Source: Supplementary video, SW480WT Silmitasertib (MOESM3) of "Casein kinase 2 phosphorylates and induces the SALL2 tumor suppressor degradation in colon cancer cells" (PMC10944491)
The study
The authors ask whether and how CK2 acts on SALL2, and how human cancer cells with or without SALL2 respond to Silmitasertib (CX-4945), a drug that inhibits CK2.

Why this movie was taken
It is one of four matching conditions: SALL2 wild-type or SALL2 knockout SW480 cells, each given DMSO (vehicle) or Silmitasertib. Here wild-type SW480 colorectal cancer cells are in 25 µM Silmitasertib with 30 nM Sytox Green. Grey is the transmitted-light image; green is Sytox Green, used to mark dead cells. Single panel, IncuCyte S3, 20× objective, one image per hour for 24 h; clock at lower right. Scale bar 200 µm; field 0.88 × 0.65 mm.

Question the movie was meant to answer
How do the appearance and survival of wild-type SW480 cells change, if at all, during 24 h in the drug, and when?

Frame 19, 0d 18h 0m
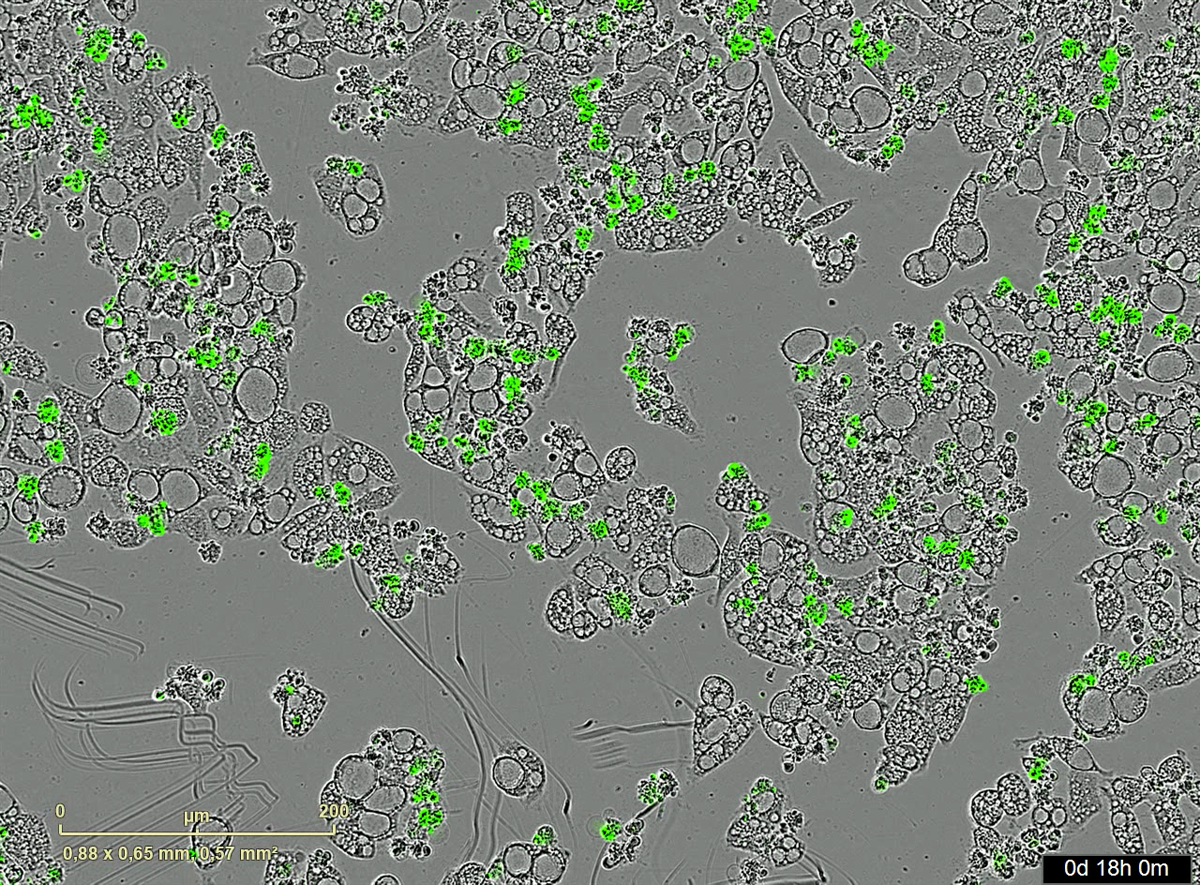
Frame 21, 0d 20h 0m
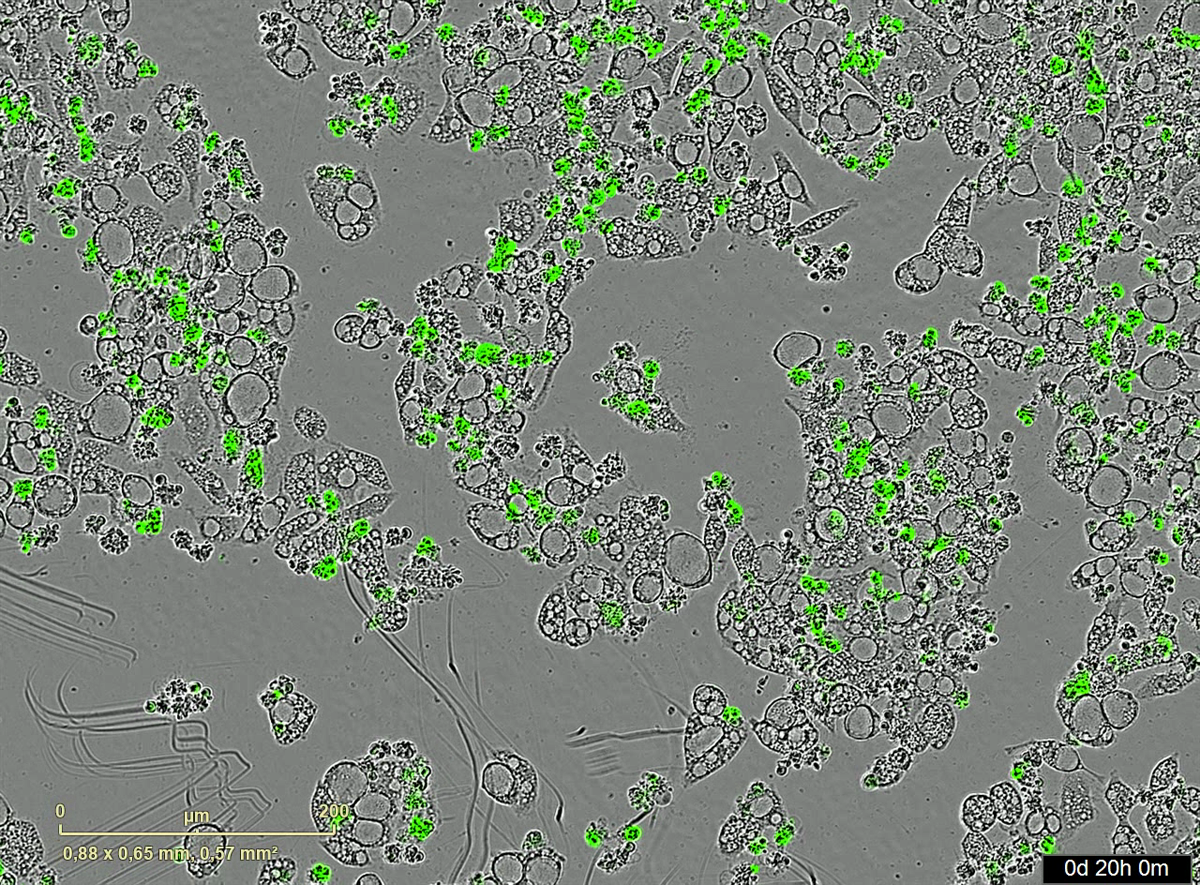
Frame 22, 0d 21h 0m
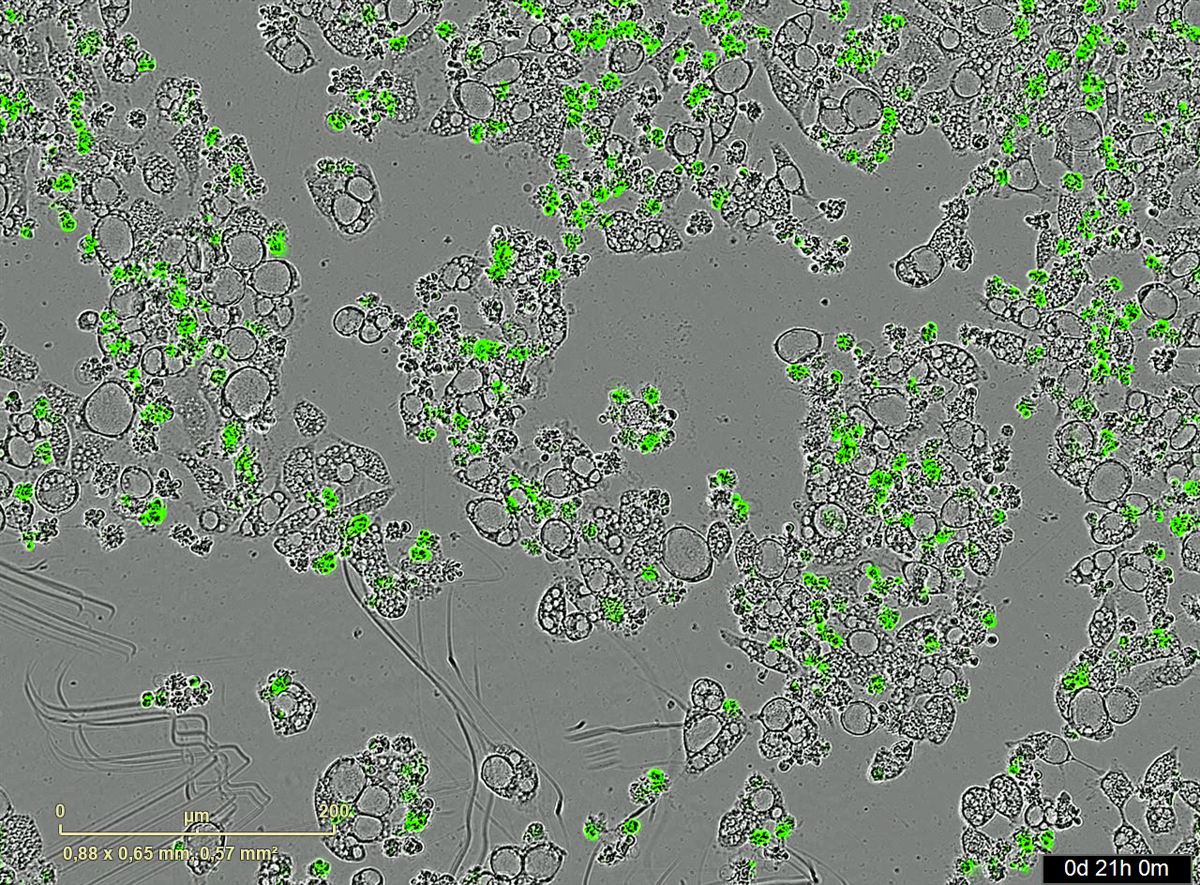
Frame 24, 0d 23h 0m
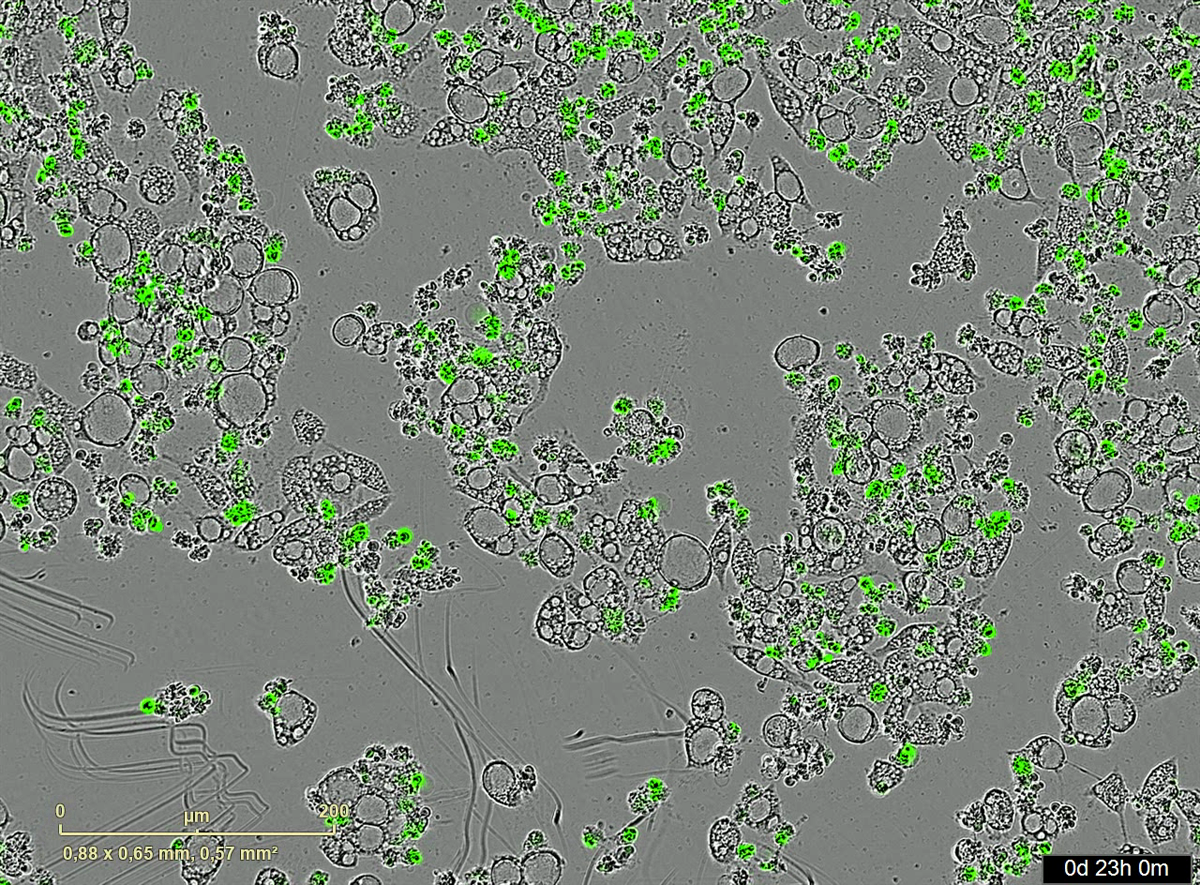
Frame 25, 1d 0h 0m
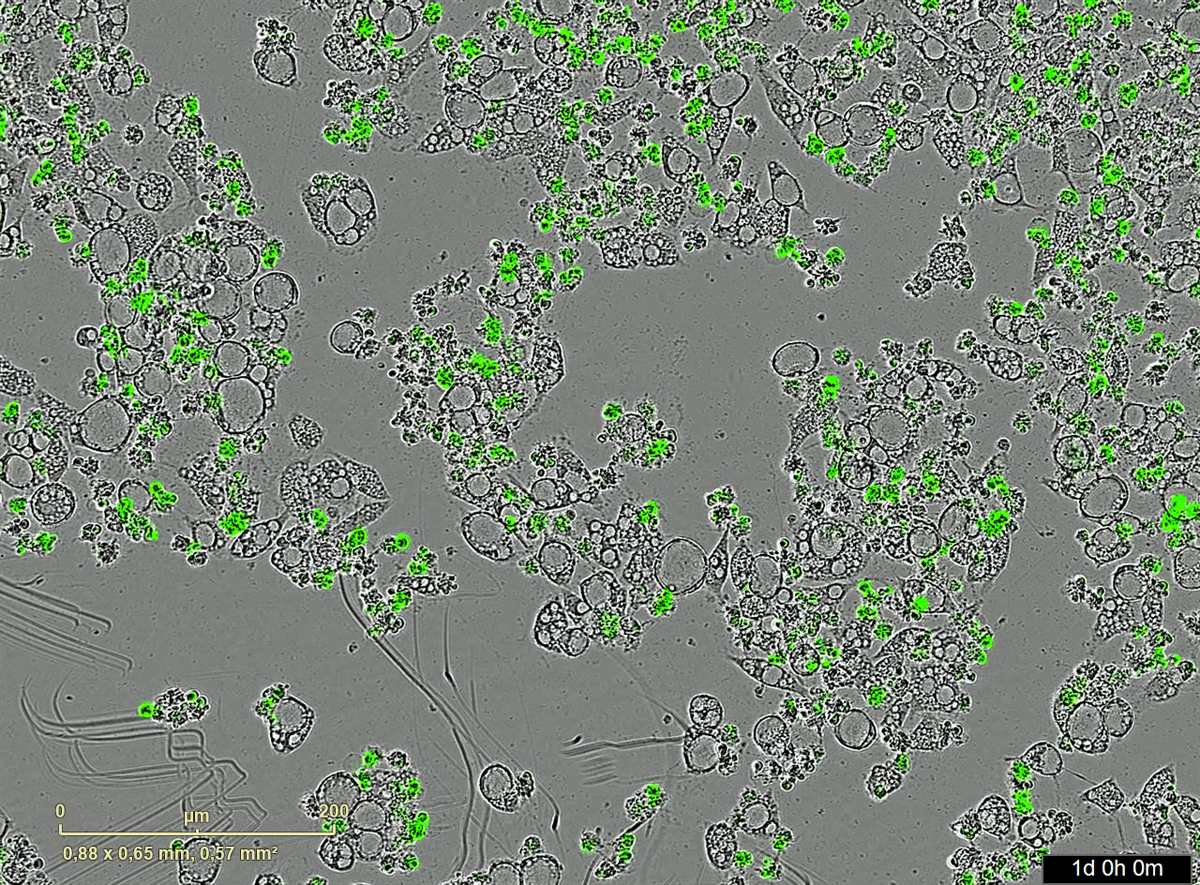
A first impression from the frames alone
Weak, speckled Sytox lies within the outline of large round compartments and stays there for about six hours. Seen: from about 18 h, two round bodies roughly 30 µm wide with sharp outlines carry diffuse, dotted Sytox. They keep both outline and signal to 24 h, unlike the compact bright signals on knobbly bodies. Inference: dying cell material or DNA may be enclosed in a neighbour's giant vacuole (entosis or engulfment). Alternatives are a ballooned, lysed cell whose dispersed chromatin fills a stable ghost, or a stained nucleus above or below a vacuole. The first would make vacuolated cells phagocytic or entotic, and the second would be a necrotic route without contraction. The notes describe a compact signal against a vacuole, but not this persistent speckled class.

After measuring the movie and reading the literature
One vacuole where a bright DNA stain fades
In one drug-swollen colon cancer cell, a bright lump of DNA death stain appears within the outline of a large vacuole, breaks into specks that stay inside that outline, and loses about nine tenths of its signal in six hours; a second round body shows only dim, dotted stain.

What is missing comes first. A z-stack, a marker of host membrane or life, and two-colour mixed cells would be needed to show that the stain is inside a vacuole of a living neighbour; none can be had from this movie. My attempt to judge host life from texture change gave no separation between stained and unstained areas. A whole-field count of stain within rings was no higher than chance.

What can be seen is narrower. The reader noted two round bodies with weak, dotted stain for about six hours. Both are there, but only one of the two tells a clear story.

Body B lies within a larger cell packed with small vacuoles. At 16 h it is an almost unstained vacuole 17.6 µm wide, with dim specks just outside it. At 17 h a compact bright lump appears within its outline. The outline reaches 26.4 µm by 19 h. From 18 to 24 h the lump breaks into specks that change position within the outline, with almost no green beyond it, and total signal falls from 33,325 to 3,629. Stained spots elsewhere fade too, to a median of half; 4 of 126 (possibly including B) faded to 0.15 or below. Rapid fading is thus rare but not proof of digestion.

Body A is a round body of about 22-26 µm with dim stain from 15 h. It does not fade steadily, green is as high just outside its rim in many frames, and it has no clear separate host. One ballooned dead cell explains it as well or better.

None of the other three movies gave an equivalent, but large vacuoles are few there, so nothing follows about SALL2.

For B, I favour DNA-containing material dispersing within the vacuole, at about 45%. Earlier work with this drug in another colorectal line found acidic, LAMP1- and Rab7-positive, dextran-filled vacuoles, which makes staining and digestion possible. The source is unknown: a swallowed cell dying in place, swallowed debris, or the cell's own nucleus. No body is seen to enter between hourly frames. A nucleus above or below the vacuole remains possible at about 25%.

The source paper reports vacuoles before Sytox, a death curve and vacuole counts, not this. Uptake of necrotic debris and entosis are known. What is left as possibly new is a single stained body dispersing within a drug-induced vacuole. One example merits a confocal check, not a claim that vacuolated cells engulf their neighbours.

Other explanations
1. The cell's own nucleus dies beside or opens into its vacuole, or the whole body is a ballooned dead cell with dispersing chromatin (about 30% for B; the best explanation for A, which has a thin beaded rim and no clear separate host). For: sudden stain with no arriving body. Against for B: stain first fills only part of a vacuole lying within a larger cell. An own nucleus released into the lumen would overlap with the best explanation in place but not in origin.
2. A stained nucleus above or below the vacuole (about 25%). For: overlap is common, specks lie beside B at 15-17 h, single focal plane. Against for B: stain spreads within the outline and not past it over six hours, moving with the cell.
3. Display or splice artefact: unlikely. The field jump of about 70 px is at 14-15 h, before B stains; any link of A to a bright body at 12-14 h crosses that jump and is not claimed.

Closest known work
Nearest opened: PMC6347595 (passages): same drug in colorectal cells, vacuoles acidic, LAMP1/Rab7-positive and dextran-filled. Left as new: stained DNA within one vacuole outline, dispersing and fading, in 1 cell.
PMC7048872 (passages): macropinocytic cancer cells consume necrotic debris and reuse its nucleotides; small debris, no methuosis.
PMC11059358 (passages): entosis review; engulfed cells die with lysosomal help; not drug-vacuolated cells.
Seen only as abstract openings: PMC6162756, PMC3118192, PMC4329815, PMC5505699. One targeted search for corpses or nuclei in methuosis vacuoles found no match in the abstracts shown.

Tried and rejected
Whole-field count of green-filled rings: no excess over shifted green, so no claim of a frequent class. Texture-correlation test of host life: stained and unstained areas gave the same values. Comparing other movies: ring hits were mostly rounded dead cells or chance overlaps, and large vacuoles too few. Lumen texture before staining: suggestive only. Two scripts failed or returned nothing and were rerun in another form.

